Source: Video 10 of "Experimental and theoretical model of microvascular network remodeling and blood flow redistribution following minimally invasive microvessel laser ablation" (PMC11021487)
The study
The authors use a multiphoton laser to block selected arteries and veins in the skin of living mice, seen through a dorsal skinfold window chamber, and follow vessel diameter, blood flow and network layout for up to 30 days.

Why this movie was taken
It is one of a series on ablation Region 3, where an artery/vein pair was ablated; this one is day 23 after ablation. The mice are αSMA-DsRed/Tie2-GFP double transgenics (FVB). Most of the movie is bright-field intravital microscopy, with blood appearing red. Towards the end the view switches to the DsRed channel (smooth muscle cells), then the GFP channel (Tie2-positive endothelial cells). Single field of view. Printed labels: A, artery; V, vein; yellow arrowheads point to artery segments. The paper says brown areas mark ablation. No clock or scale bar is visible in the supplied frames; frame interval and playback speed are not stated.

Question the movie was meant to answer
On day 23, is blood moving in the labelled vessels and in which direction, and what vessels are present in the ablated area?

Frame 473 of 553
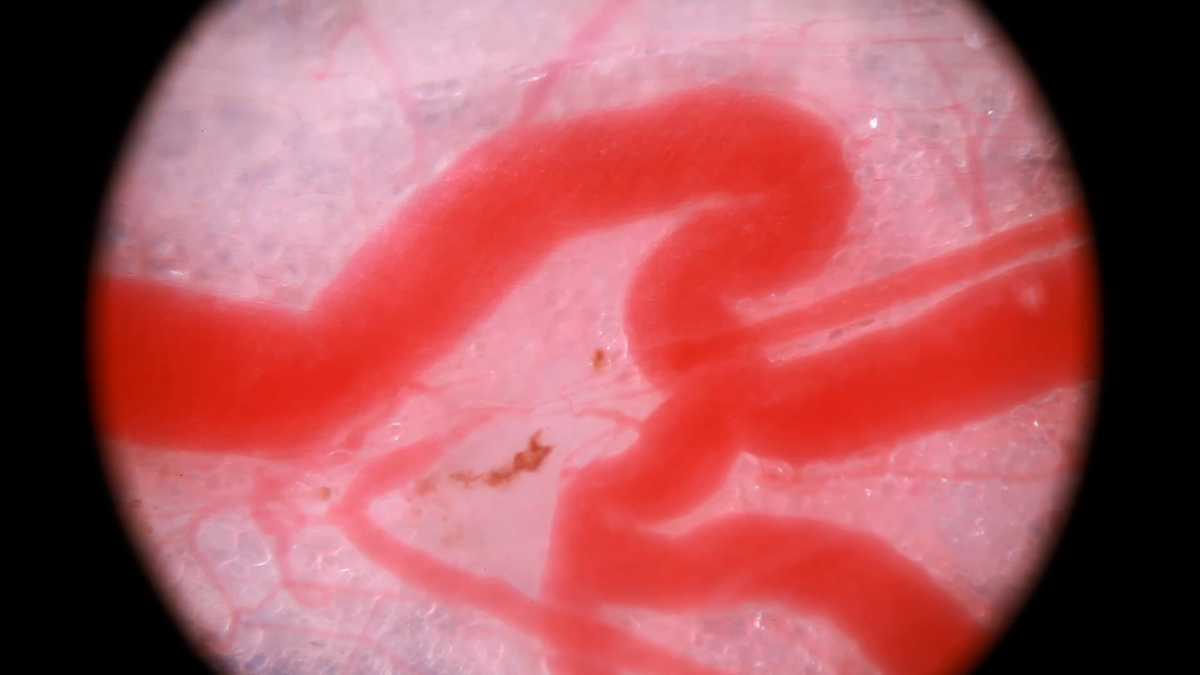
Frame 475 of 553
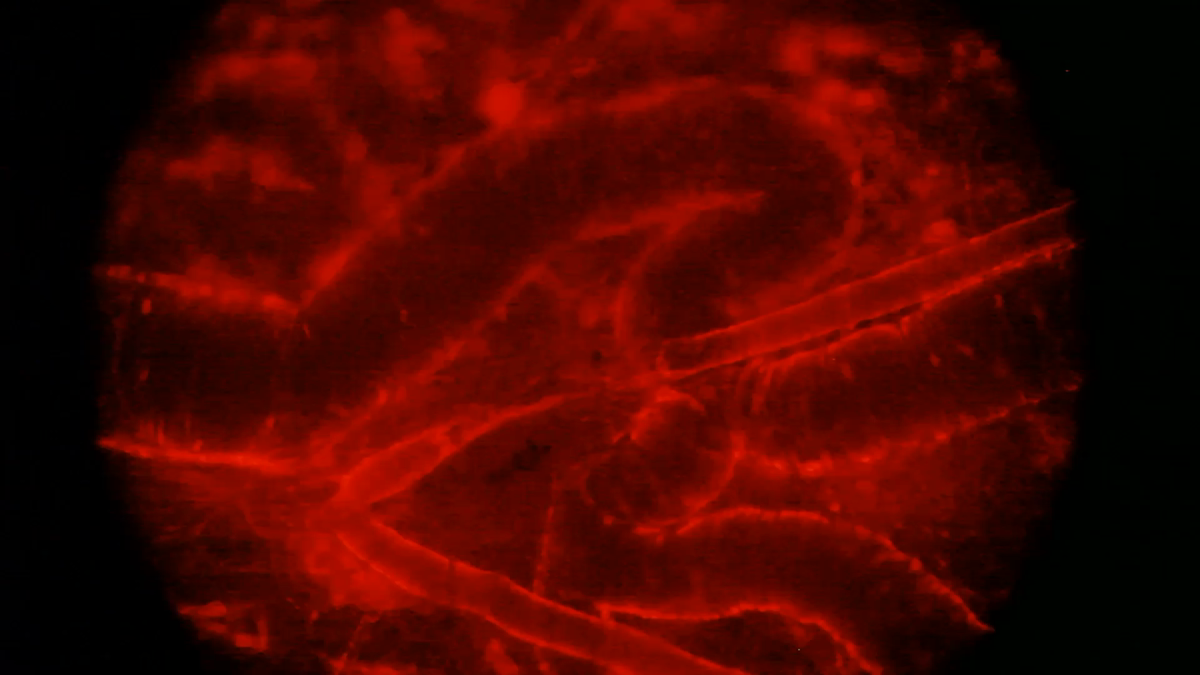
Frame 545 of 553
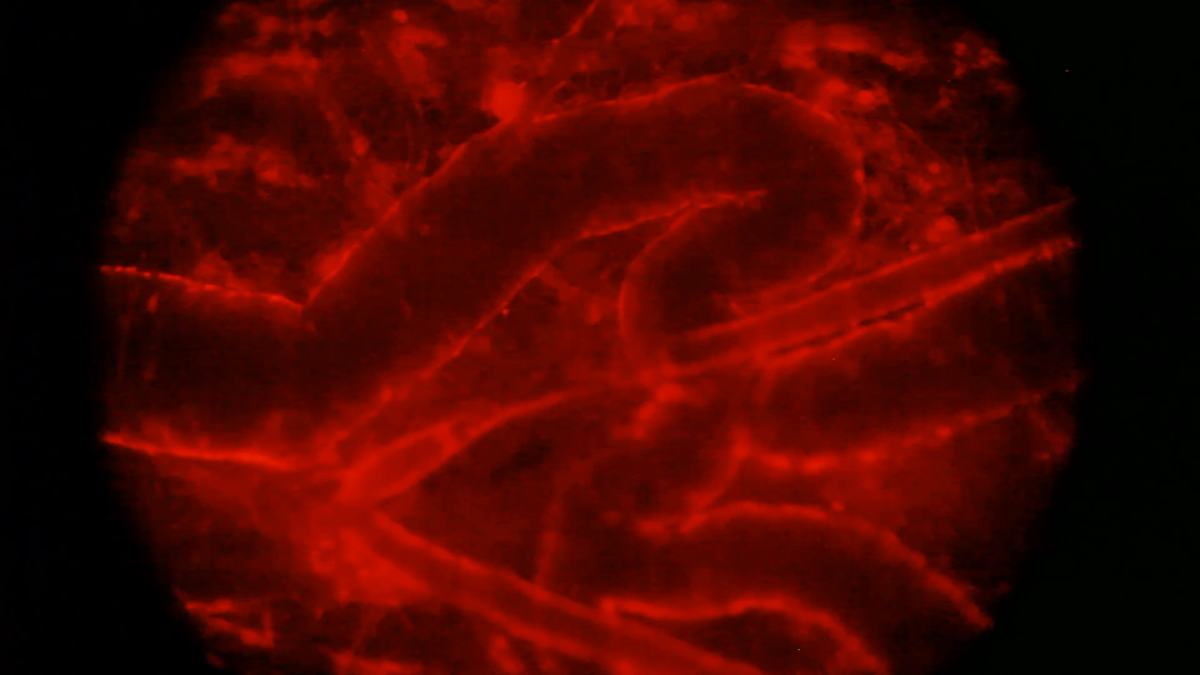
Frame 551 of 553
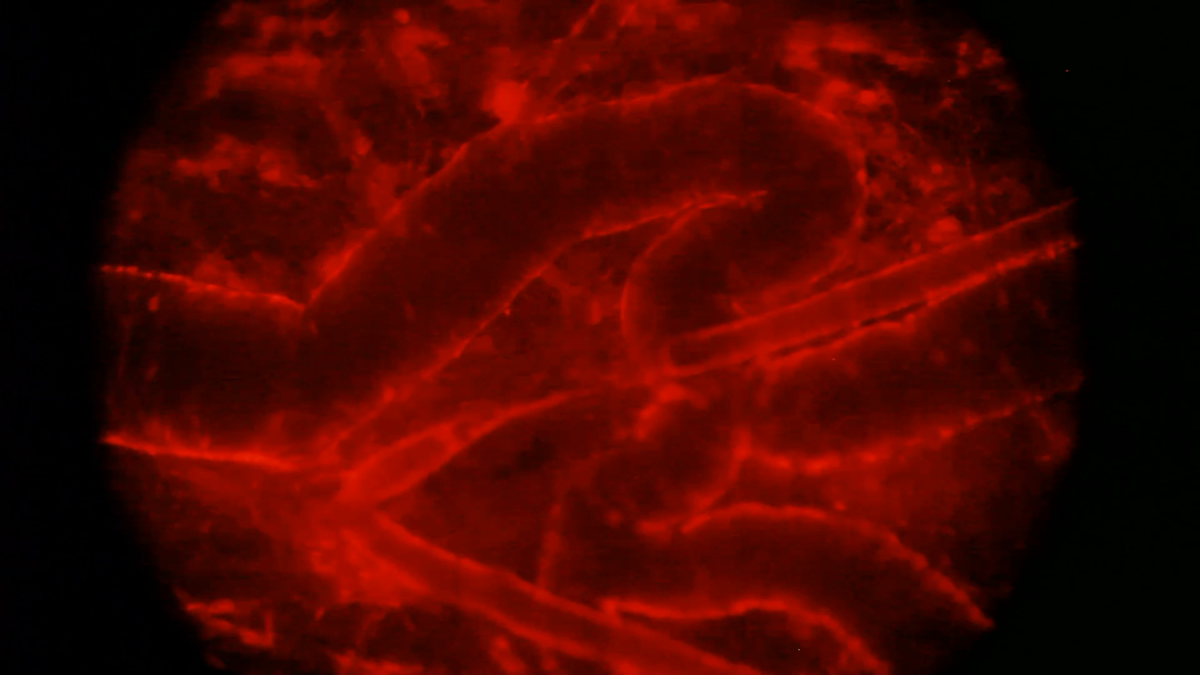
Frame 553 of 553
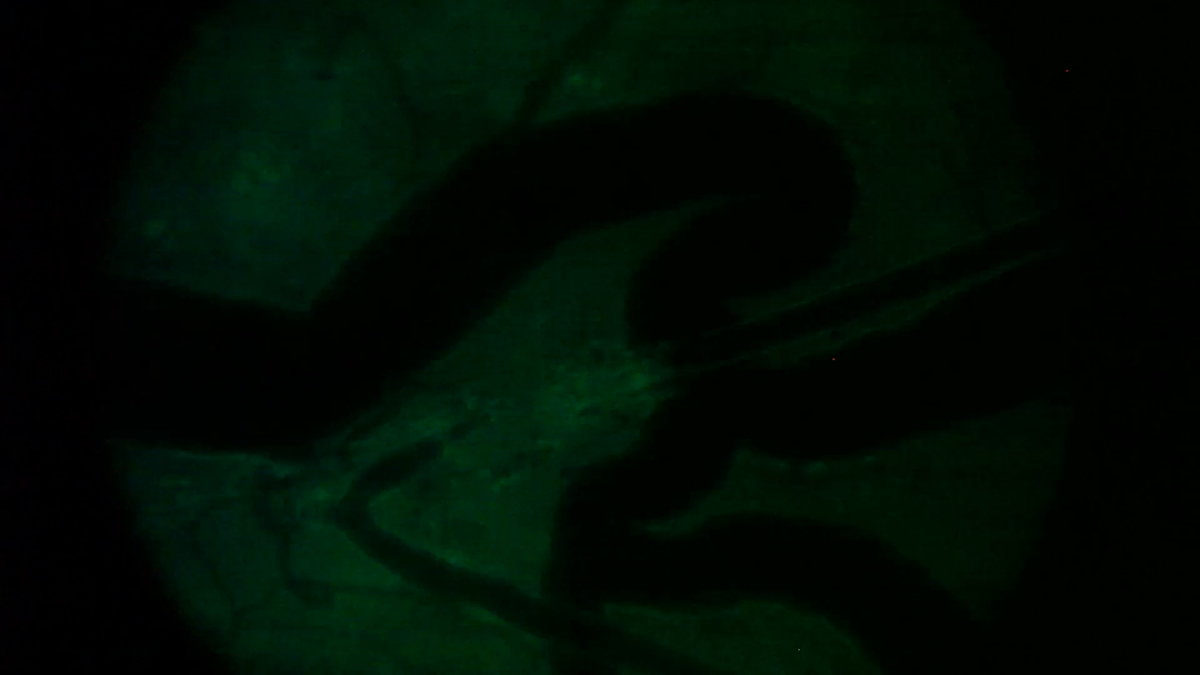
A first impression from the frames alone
ΑSMA strand spans ground where no equally wide blood column exists. Seen: labelled walls of the tapering branch converge into a thin strand reaching toward the upper artery, and it keeps its course through the focus changes; bright-field shows only pale threads there and blood approaches from both sides. The notes report that on day 6 the label stopped short of the burn on both sides, so it probably formed during repair. Inference: mural cells may be arriving along a narrow vessel before it carries much blood, or myofibroblasts may mark a scar track. Muscle ahead of lumen enlargement would be unusual if flow is the usual cue for mural recruitment.

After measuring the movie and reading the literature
Muscle-marker strand enters a healing artery gap
Twenty-three days after a laser cut one mouse skin artery, a thin strand carrying a muscle marker reaches about halfway across the gap, where bright-field shows only fine blood threads; by day 30 it crosses most of the gap, and the paper itself marks it there as ingrown smooth muscle.

When a laser removes a piece of artery, the stumps must be rejoined or bypassed. In this day-23 view the first reader saw a strand of smooth-muscle label spanning the gap, over ground where bright-field shows only pale threads.

The strand is real, but it does not span the gap. Of 19 bins along the path, 9 are strongly labelled; three of those are simply the wall of the branch's remaining lumen. In the gap proper 6 of 12 are strong, then label fades to background before returning at the upper stump. It survives refocusing, only 1 of 76 null bins in the same image is as bright, and the burn coincides in both channels.

Nor is the ground empty of blood. Threads lie in or beside most of the outer strand. The label is wider than the nearest thread in 7 of 8 measurable bins, but equal in one and only slightly wider in two. I did not measure an intact arteriole of the same size. A vessel wall is always wider than its blood and widefield blur adds more, so this mismatch is not shown to be unusual.

The timing is informative. On day 6 no path across the gap is labelled, although an intact wall in the same frames is. On day 30 the strand is strong over most of its course, then patchy near the upper artery. It therefore appears during repair, at one site in one mouse. Region 2 on day 23 shows a blunt stump instead (by eye).

The source paper explains most of this. Fig. 3D marks the same strand on day 30 as migrated smooth muscle, and its text says endothelial and muscle cells spanned the gaps. Fig. 5b shows thin vessels with flow here on day 14, so blood entered the gap before the day-23 view. That weakens the idea of muscle arriving first, although the strand was not registered to those vessels.

My reading is mural cells extending along narrow vessels (about 70%). Against it, the cells in Fig. 3D lie lengthwise and overlap green only in part, and GFP is not raised along the day-23 strand in the single dim frame. A myofibroblast track (about 20%) remains possible. Cell identity and cause are untested. In wounded cornea, mural cells likewise spread along vessels often perfused first.

What is left beyond the paper is small: when this strand appears, and its width against nearby blood.

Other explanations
(1) Myofibroblast or scar track (about 20%). For: wound ground, lengthwise cells, partial green overlap, no raised GFP on day 23, marker not specific. Against: continuity with the arterial wall, single narrow course between arterial ends, the burn itself unlabelled. Deciding test (second marker, collagen imaging) cannot be run here. (2) Surviving collapsed wall of the old artery (about 5%). Against: day 6 and the post-ablation panel show label stopping at the burn. (3) Another depth, bleed-through or focus artefact (about 5%). Against: persists through refocusing and lies in the day-30 optical image. An ordinary or contracted small arteriole with a lumen too narrow for bright-field is a form of the best explanation and would make the width mismatch unremarkable; it is not excluded.

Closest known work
Nearest: the source paper PMC11021487 (opened): same strand on day 30, same reading. Left as new: only that the strand already fills half the gap on day 23, is absent on day 6, and is wider than nearby blood threads. PMC6045577 (opened): in wounded mouse cornea NG2 mural cells were confined to vessels and moved toward the front along them, while sprout tips were often perfused but uncovered. Same: mural cells following repair vessels. Differs: cornea, NG2, capillary sprouts rather than a cut artery. PMC5520106 (abstract only) and PMC11006894 (abstract only) concern pericyte control or pericyte cover of sprouts. Seven searches found no other paper on alpha-SMA strands across a laser-cut artery.

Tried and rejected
Bright-field frame-to-frame variance as a flow map: it lit the branch lumen and larger vessels, but compression blocks and edge jitter swamp threads a few pixels wide, so no signal on the strand is not evidence of no flow. GFP: one dim frame in the main movie, with autofluorescent scar nearby; no rise along the strand, reported as unfavourable but weak. Day-6 paths were limited to the gap between the two burns because days cannot be registered exactly. My first draft said the strand filled about 60% of the path; counted by bins it is 9 of 19 overall and 6 of 12 beyond the lumen. Nulls for day 30 have values up to 81 where lines meet the arteries at the path's end, so the last day-30 bins are not secure.

